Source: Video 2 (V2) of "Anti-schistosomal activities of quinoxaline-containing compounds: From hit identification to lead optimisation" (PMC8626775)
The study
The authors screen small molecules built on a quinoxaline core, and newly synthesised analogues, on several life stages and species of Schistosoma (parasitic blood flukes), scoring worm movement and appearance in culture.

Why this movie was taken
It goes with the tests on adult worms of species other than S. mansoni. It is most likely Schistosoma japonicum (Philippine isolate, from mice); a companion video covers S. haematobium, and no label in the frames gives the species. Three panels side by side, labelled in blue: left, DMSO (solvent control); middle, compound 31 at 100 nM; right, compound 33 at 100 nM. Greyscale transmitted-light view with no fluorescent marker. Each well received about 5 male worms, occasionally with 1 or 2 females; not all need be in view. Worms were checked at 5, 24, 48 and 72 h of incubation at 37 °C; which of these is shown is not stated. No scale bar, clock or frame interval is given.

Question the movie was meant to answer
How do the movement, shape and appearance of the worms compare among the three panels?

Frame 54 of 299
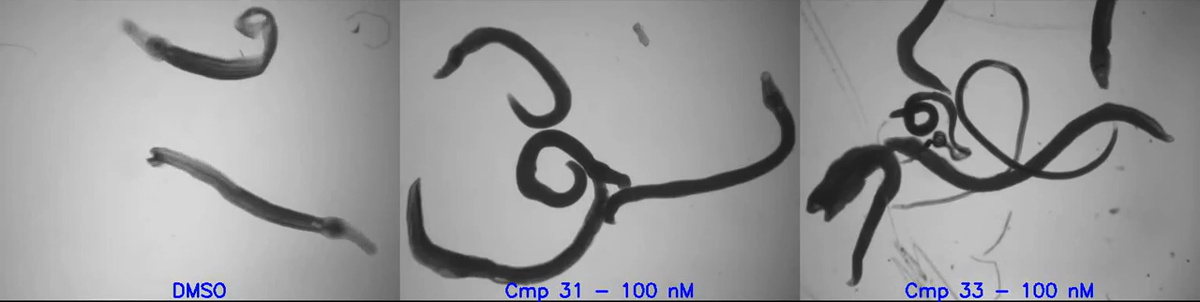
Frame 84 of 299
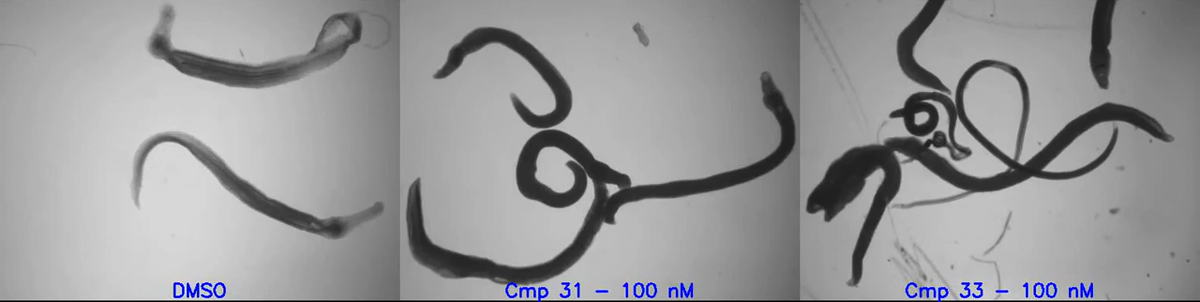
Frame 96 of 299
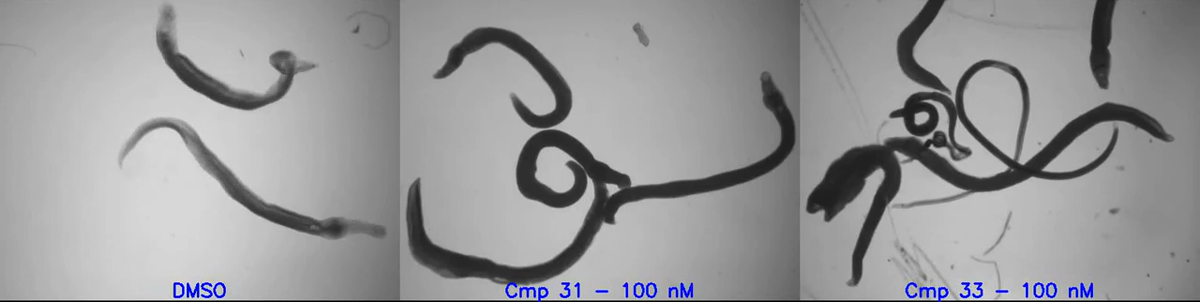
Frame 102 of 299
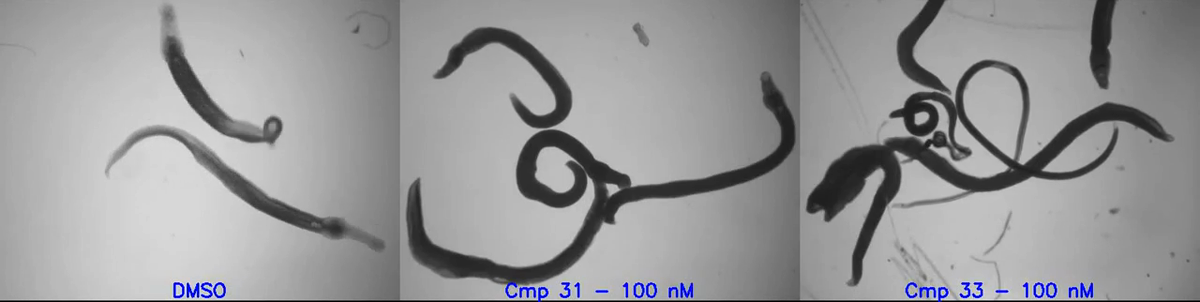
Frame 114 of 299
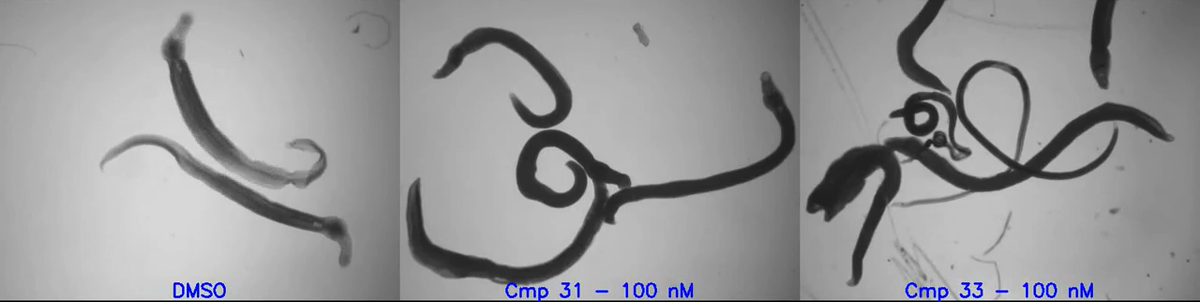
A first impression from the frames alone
The forebody turns first and the trunk follows around the sucker, so the worm pivots in steps, including when it reverses. The notes treat forebody flips and trunk swings as separate regional events. In sequence they look linked. The forebody bends to about a right angle by 76-84, and by 102 the trunk has pivoted the same rotational way until the two are aligned. The forebody bends further the same way by 126, and the trunk is aligned again by 150. At 193-243 the forebody turns back the opposite way, and the trunk also swings back (201-216, then 252-294). This suggests steering or searching in which the head sets the heading and the hind body catches up around an anchor. The bend at 168-186 is an exception: the trunk does not follow it before the reversal. Basis: angles and order are seen; steering is inferred. There is one worm and only a few cycles.

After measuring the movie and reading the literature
Fluke's front bends; body only sometimes follows
In one untreated blood fluke the hind body swung round to follow 4 of 6 sideways bends of the front end, but in its neighbour only 1 of 6, so this looks like ordinary sucker-based crawling or probing rather than a steering rule.

The decisive check, repetition in many control worms with a clock, cannot be run here, and the nearest substitutes mostly went against a general rule. Counting all bends of at least 35 degrees, the trunk did most of the realigning in 4 of 6 bends of the upper control worm, but in 1 of 6 of the lower worm in the same well. One S. haematobium control male, tracked in part, did not show it: its trunk turned 51 degrees while its forebody turned 21.

Within the upper worm the first reader's sequence is real. The movie holds 50 distinct images, all of which I measured where the worm was in view. Three clockwise bends of 64-80 degrees, peaking at frames 37, 79 and 127, were each followed by 42-51 degrees of trunk rotation the same way. The first of these had been missed. After the forebody reversed by 156 degrees with the trunk still, the trunk followed by 42 degrees (frames 187-223). Bend predicts the next trunk step (r=0.60, p=0.015), and velocities match best with the forebody 3-4 images ahead, although a smaller peak lies at the opposite lag. One bend of 91 degrees was undone by the forebody alone, and the last was still open at 69 degrees.

In the lower worm four bends closed by the forebody itself and one was unfinished. Velocities match best at zero lag, and the coupling is weak (r=0.25, p=0.09).

The pivot is not fixed. The upper worm's three largest sucker steps fall at alignments, which raised the idea of a two-stroke turn with a re-grip. Tested, it held weakly in the upper worm (p=0.022) and failed in the lower (p=0.35).

What is seen is the order and size of turns in two worms. Attachment, muscle action and steering are untested. The likeliest account is ordinary sucker walking and probing, which the source paper lists as normal male motility while plotting only whole-well movement. Other work describes the trematode forebody as the locomotory region and plate attachment by the ventral sucker. What remains new is a small measurement of a known behaviour, with elastic recoil, sucker slip and tail-driven rotation not excluded as contributors.

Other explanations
1. Deliberate steering, the head sets the heading and the body follows (about 8%). For: upper worm, 4 of 6 bends, 25 steps to 1. Against: lower worm 1 of 6; upper bend of frame 187 undone by the forebody; S. haematobium trunk turned 51 deg while the forebody turned 21 (frames 163-199); no target in view.
2. Chance coincidence of independent forebody flips and trunk swings (about 12%). For: six bends per worm, lower worm at or near chance. Against: p=0.015 and 0.038 in the upper worm; swapping worms gives r=0.02 and -0.14.
3. Passive recoil of a bent neck, a slipping sucker, or rotation driven by the coiling hind body or contact with the other worm, as the sole cause (about 5%; likely contributors). For: sucker steps at alignments; the trunk turns as a unit (near and far r=0.95 at lag 0); the unfollowed bend at 157-187 coincides with the tail overlapping the other worm. Against: the trunk is still during frames 187-205, then turns 42 deg while the forebody is held. Muscle or force data would be needed and cannot be had here.
4. Image artefact: excluded. Repeated frames only lower the sampling, and the treated panels in the same file are almost still (mean difference 0.03 and 0.07).

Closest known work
Nearest: PMC8626775 (opened), which names sucker walking, bending and adherence as normal male motility, without kinematics. What is left as new is only the angle measurement and the per-bend count in two worms.
PMC4571110 (opened, passages): region in front of the ventral sucker specialised for locomotion, leech-like crawling; anatomy, mostly cercariae, no angles.
PMC4055629 (opened, passages): S. mansoni males attached to plates by the ventral sucker; tracks tail-tip speed, not regional order.
PMC3542114 (opened, passages): counts body bends of S. mansoni adults; no regional lag.
PMC7117656 (opened, passages): worms attached in vessels by the ventral sucker; no turning kinematics.
Searches on fluke turning and sucker walking found nothing closer; older or closed literature was not reachable.

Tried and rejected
Circular-shift nulls for the bend-trunk coupling gave p near 0 but allow only about 40 shifts of slow signals, so phase-randomised surrogates were used instead. A near-to-far wave down the trunk was not found (peak at lag 0). A sucker shift tied to trunk catch-up failed in the lower worm. The S. haematobium track failed where the tail crossed or the forebody shortened; only plausible images were used. My first report called the observation confirmed; the per-bend count lowers that to partly confirmed.

